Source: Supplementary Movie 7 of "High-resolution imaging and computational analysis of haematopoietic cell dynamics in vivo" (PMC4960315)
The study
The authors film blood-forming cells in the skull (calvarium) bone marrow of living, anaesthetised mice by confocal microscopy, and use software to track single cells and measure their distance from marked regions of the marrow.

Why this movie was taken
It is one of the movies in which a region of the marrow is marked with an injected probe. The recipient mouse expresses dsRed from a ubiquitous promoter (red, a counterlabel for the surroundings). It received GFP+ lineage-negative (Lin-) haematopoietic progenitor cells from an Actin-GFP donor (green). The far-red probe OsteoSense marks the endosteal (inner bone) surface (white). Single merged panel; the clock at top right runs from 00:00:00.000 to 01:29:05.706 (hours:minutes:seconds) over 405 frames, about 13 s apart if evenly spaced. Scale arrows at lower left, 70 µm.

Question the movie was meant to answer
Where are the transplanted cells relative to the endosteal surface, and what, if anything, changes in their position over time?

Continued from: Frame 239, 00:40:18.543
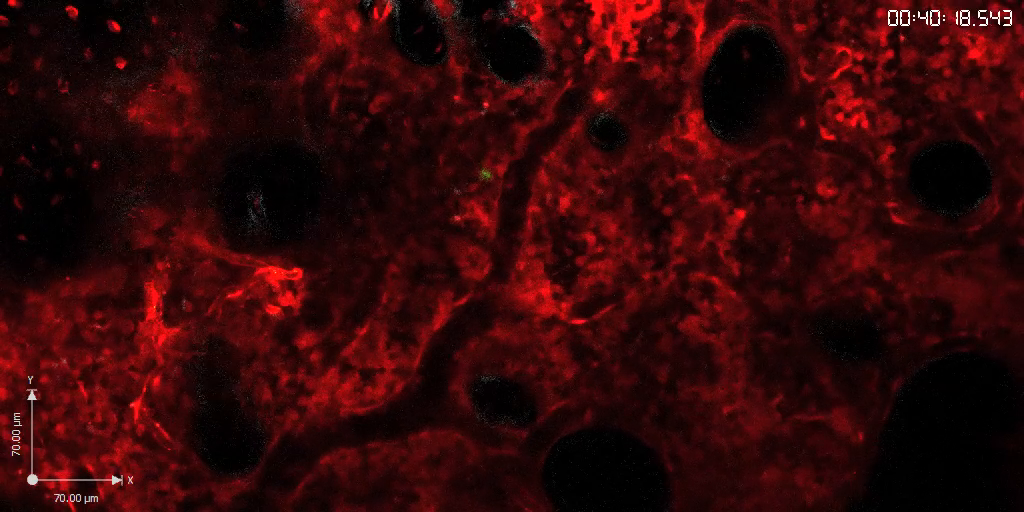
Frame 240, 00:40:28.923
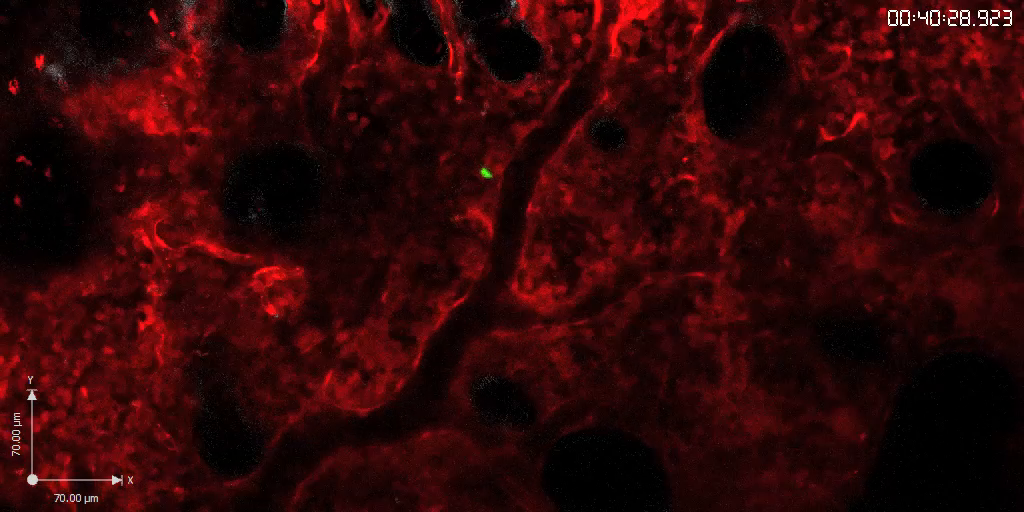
The donor cell returns to bright, compact GFP fluorescence within about 10 seconds, as the whole marrow slips or is refocused to a new depth. It has moved about 1 µm or less and remains roughly 15 µm from the vessel and 70 µm from the nearest marked endosteum in plane. Recovery in step with the surrounding tissue argues strongly that the earlier dimming was a focus effect, so I now think its own movement in depth is a less likely cause. Lodgement remains the best reading.

The main vessel's upper lumen and the side branch reopen together, with dsRed-positive walls, probably endothelium, sharply outlined. Marrow replaces bone at the bony edge, and the OsteoSense patch in the far bone profile shrinks and fades, supporting a recess confined to certain depths. Beside it, the thick dsRed-positive strand breaks up while a thin curved wall appears around a dark space, perhaps a small vessel bend. These simultaneous changes are too fast for remodelling.

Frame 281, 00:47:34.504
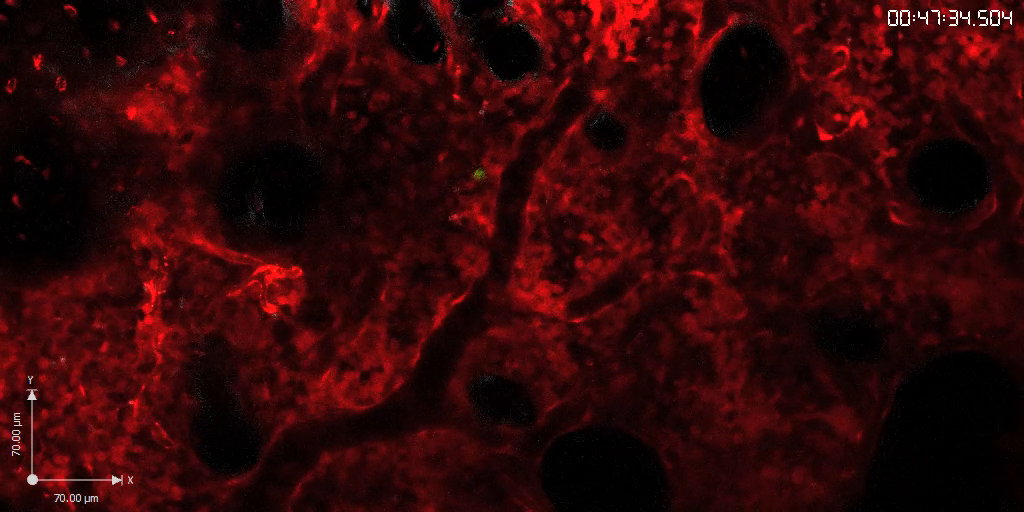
The donor cell moves back from the vessel. Over seven minutes its GFP signal shifts gradually by about 5 µm away from the vessel wall, and its gap to the lumen widens from about 15 to 19 µm. The nearby bone profiles drift only 1–2 µm, leaving about 4 µm unexplained. The cell remains rounded, without a visible leading protrusion, and about 75 µm from the nearest endosteum in plane.

It dims as it shifts, most clearly at about 43–44 minutes, so the section is also leaving its centre. Yet when host marrow was cut in a closely similar way, at about 35 minutes, the cell lay some 4 µm nearer the vessel. A small reverse repositioning is therefore more likely than a new slice through an obliquely placed cell. Toward and then away from the vessel, the cell is probably wobbling within a confined site; sustained migration is not evident.

The marrow is drifting in depth: host tissue covers the side branch's mouth while its farther lumen clears. In the notched bone, the OsteoSense patch and its dsRed-positive core return, as the curved wall nearby fades and the thick strand reappears. The return of this earlier arrangement supports a fixed soft-tissue recess or canal in the bone, not remodelling.

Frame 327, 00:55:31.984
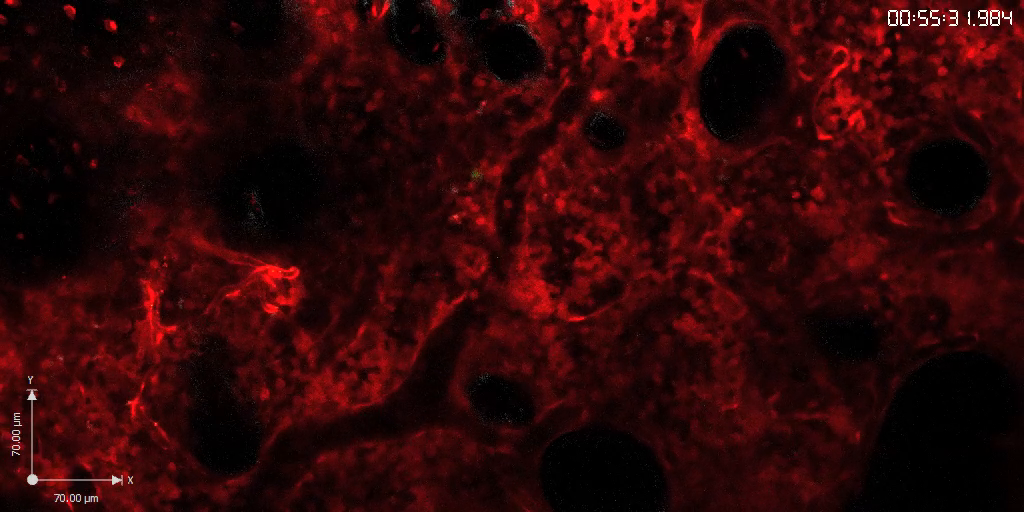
The donor cell stays lodged beside the vessel while the marrow keeps drifting gradually in depth. It shifts by only 1–2 µm, no more than tissue jitter, so the displacement noted earlier does not continue into migration. In plane it remains 15–20 µm from the vessel and about 70 µm from the nearest marked endosteum. Its GFP fades to a faint spot by 55 minutes. The same fading reversed abruptly at about 40 minutes, so the section is probably leaving the cell again; GFP loss or movement in depth is not excluded.

Host tissue narrows the vessel's upper lumen and finally interrupts it near the side branch, whose own lumen also fades, while the lower trunk stays open. Different osteocyte-like cells appear in bone and the marrow near the bony edge dims, so the vessel probably arcs out of the plane rather than constricting or becoming plugged. The OsteoSense patch and its dsRed-positive core persist, again showing no remodelling.

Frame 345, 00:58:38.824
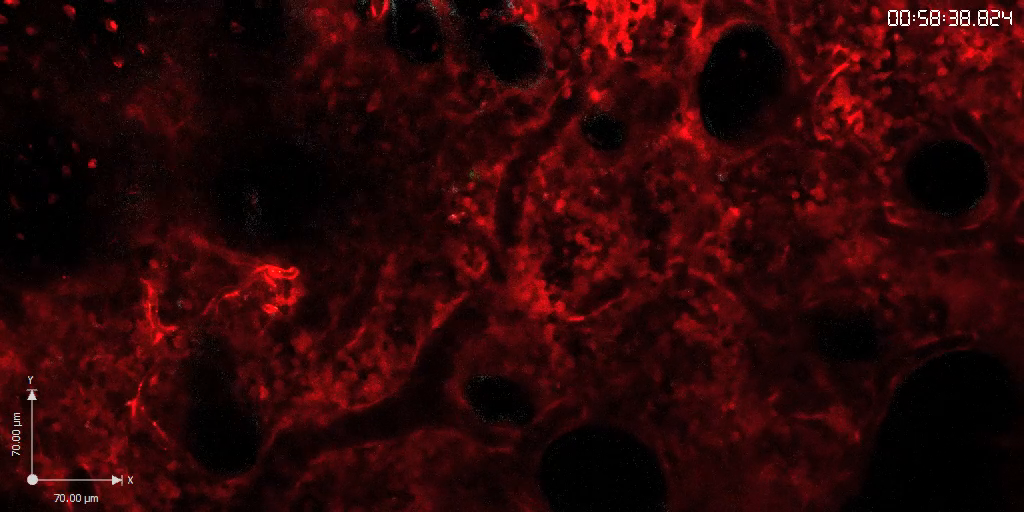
The donor cell is now only a trace of GFP beside the vessel, and it shows no clear sign of moving off. The faint spot shifts by about 2 µm away from the vessel, slightly more than the bone beside it, and with so little signal neither this shift nor its shape can be trusted. In plane it lies roughly 20–24 µm from the visible lumen, partly because the lumen is cut narrower here, and 70–80 µm from the nearest endosteum. Host marrow near the bony edge also dims gradually, so the section is probably still drifting off the cell, but GFP loss or movement in depth remains possible until it reappears.

The vessel's upper lumen now reaches farther toward the gap near the side branch, while the lower trunk becomes hazier and narrower. This weakens the case for a plug and fits a curved vessel cut at another depth.

Beside the notched bone, one dsRed-positive strand fades as its neighbour sharpens, whereas the OsteoSense patch and osteocyte-like cells persist. The framework is being sectioned differently, with no evident remodelling.

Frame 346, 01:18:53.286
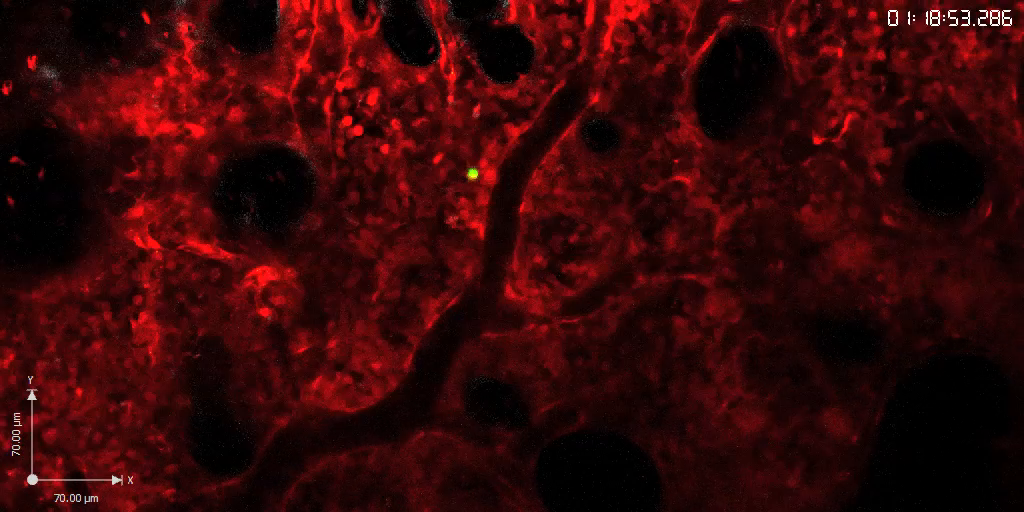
The movie skips about 20 minutes here: the clock jumps from 58:38 to 1:18:53 between neighbouring frames, so whatever the marrow did in between was not seen. After the gap a bright, compact GFP+ cell sits at the old site beside the vessel, within about 3 µm of the last faint trace relative to the bone. It lies about 20 µm from the lumen and 70–75 µm from the nearest endosteum in plane. It is most likely the same donor cell, which would make GFP loss or death very unlikely. Still, an excursion and return, or replacement by another donor cell, cannot be excluded over so long a gap, so 79 minutes is only an apparent residence.

The marrow is now cut at a very different depth, and refocusing or new acquisition settings could account for the brighter signal. Marrow and thin dsRed-positive strands, probably small vessels, occupy much of the former bony edge, where separate bone profiles now stand, so the bone is probably continuous at one level and breaks into projections at another. The OsteoSense patch stays put within one of them. The main vessel runs unbroken and its side branch reopens, so the earlier interruption was most likely a sectioning effect, not a plug or constriction.

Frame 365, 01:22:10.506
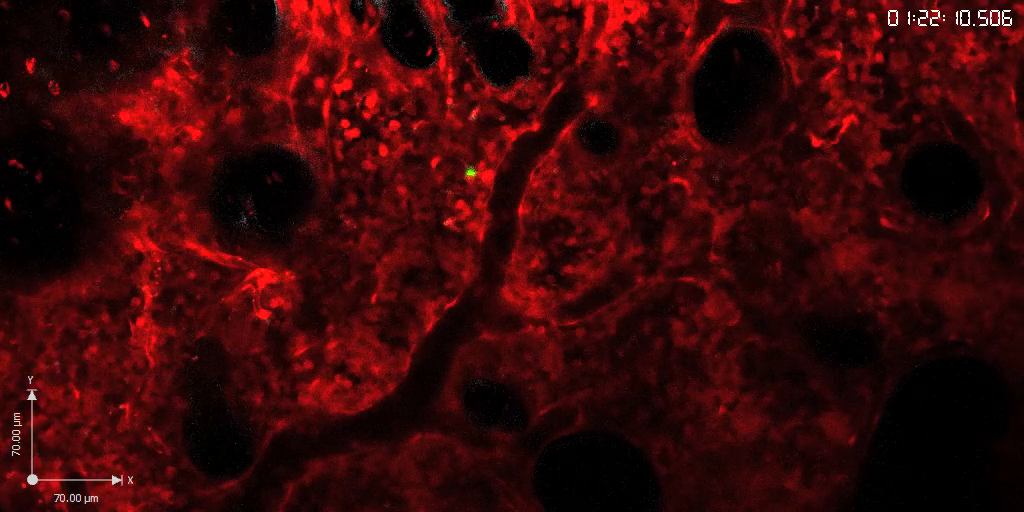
The donor cell keeps its site beside the vessel for another three minutes, extending its apparent residence to about 82 minutes. It moves only 1–2 µm, as do the nearby bone profiles, and remains roughly 15–20 µm from the vessel and 70–75 µm from the nearest marked endosteum in plane. Its GFP signal gradually becomes smaller, dimmer and flatter, without a protrusion or directed shift. Since earlier fading reversed, the section is probably sliding off the cell's centre again, though movement in depth remains possible.

The surrounding marrow supports a slow depth drift. The dsRed-positive core within the OsteoSense patch returns, paired osteocyte-like spots sharpen in the same bone, and the bone profile near the lower vessel lengthens. The main vessel's upper lumen narrows gradually but stays continuous with its branch; an off-centre cut explains this more simply than constriction, because bone changes outline at the same time. The strand beside the notched bone thins while a curved wall sharpens below it, probably the same fixed small vessel or stromal network cut differently.

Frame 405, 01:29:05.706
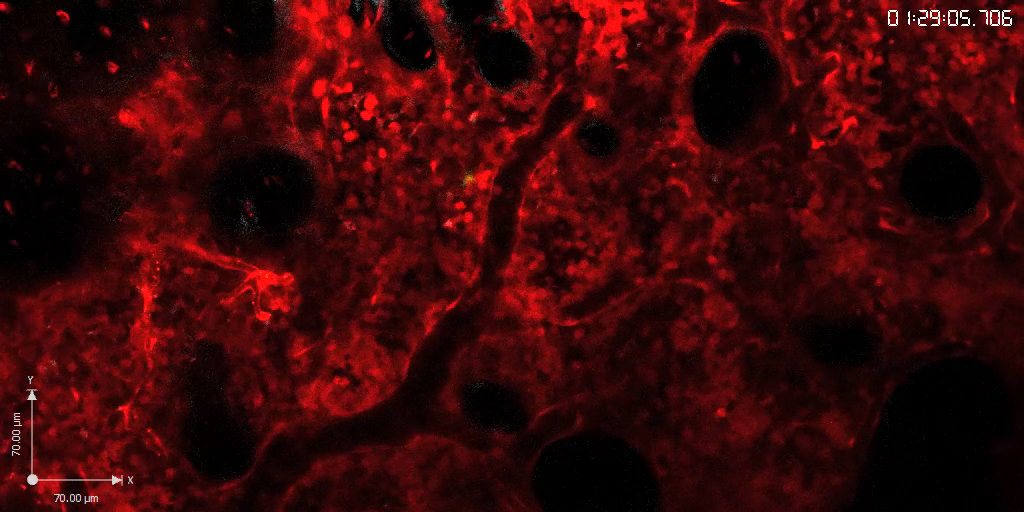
The donor cell probably ends the movie still lodged beside the vessel, but its GFP fades to a trace, mostly between about 82.5 and 84 minutes. Host marrow around it changes little during that fade, so a slight drift at the cell's edge and movement of the cell itself in depth would look alike. The trace overlaps dsRed-positive host signal, so cell shape is unreadable. After about 84 minutes its centre creeps about 4 µm roughly parallel to the vessel while nearby bone moves 1–2 µm or less. A small repositioning is possible, but an oblique cell cut near its edge could look the same.

The tissue does drift in depth afterwards: the vessel's upper lumen narrows slightly, different round host cells sharpen nearby, and marrow near the bony edge dims as faint OsteoSense haze emerges. The branched dsRed-positive structure sharpens in its old place.

In the roughly 69 minutes actually filmed, on either side of a 20-minute gap, the cell stays within several µm in plane, about 13–24 µm from the visible vessel lumen and 70–75 µm from the nearest endosteum. The movie shows no sustained migration towards bone, favouring retention in the marrow. Depth movement, events in the gap, distance to unseen bone and the molecules holding the cell remain unresolved.

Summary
Marrow blood-forming cells live among stroma and vessels packed between bone surfaces; in other work, signals from both vessels and bone hold progenitors in place. Here one GFP+ donor cell sits in dsRed-positive host marrow, usually 15–20 µm from a branching vessel, probably a sinusoid or venule about 23 µm wide. A GFP+ cell keeps that site whenever filmed from 0 to 59 and 79 to 89 minutes, compact and without a sustained protrusion. The 20 minutes between were not recorded, so identity across the gap is very likely but not proven. The cell creeps about 5 µm toward the vessel at 25–31 minutes and about 4 µm back between 40 and 47 minutes. Host marrow cut at closely similar depths shows these offsets too, so small repositioning is the likelier reading. Its net shift of about 11 µm is largely drift shared with the bone; some 4–6 µm remains.

The cell fades at about 3.8, 37–40, 43–59 and 82.5–89 minutes. The first two fades reverse abruptly as bone outlines and vessel branches change, the third is reversed when filming resumes, and the last is not. The marrow is therefore mostly moving through the focal plane, not losing the cell or remodelling, although the last fade could include movement in depth. Adhesion, chemokine retention or simple crowding could hold the cell.

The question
The movie answers partly. In plane, the donor cell starts about 73 µm from the nearest OsteoSense-marked endosteum (0:00) and ends about 75 µm from the same bone profile (1:29:05). Intermediate frames (9:41, 30:47, 47:34) give about 71–76 µm, so there is no sustained migration toward or away from bone. The differences are within measurement and sectioning error.

Limits are one cell, a single drifting plane, unseen bone above or below, the unfilmed 20 minutes and a trace signal at the end. OsteoSense fades steadily even when the same depth returns, while dsRed does not, so the probe is most likely bleaching; distances after about 30 minutes rely mainly on bone outlines.

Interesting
1. The donor cell lives closer to a vessel than to visible bone. This could be a perivascular niche or chance, since vessels are dense in marrow. I am confident of the in-plane position, not of preference. Test: compare many cells in 3D with random positions, label endothelium, and block CXCR4 or VLA-4.

2. The donor cell's step toward the vessel and later return suggest confined wobbling in a crowded site. Confidence is moderate, because oblique sectioning could still contribute. In other work, mouse stem-cell-enriched cells in calvarial marrow were rounded and moved little, whereas progenitors were elongated and motile (PMC4649139). This cell behaves more like the former, but its identity within the Lin- pool is unknown. Test: fast z-stacks with drift correction, compared with fixed host landmarks, using sorted stem and progenitor cells.

3. One bone profile holds an OsteoSense patch with a dsRed-positive core that disappears and returns at repeatable depths. It is probably a soft-tissue recess, canal or lacuna; active remodelling is a guess. I am fairly sure it is a fixed structure, unsure of its identity. Test: 3D imaging with second-harmonic collagen signal, a vessel dye, and osteoclast and osteoblast reporters, repeated over days.

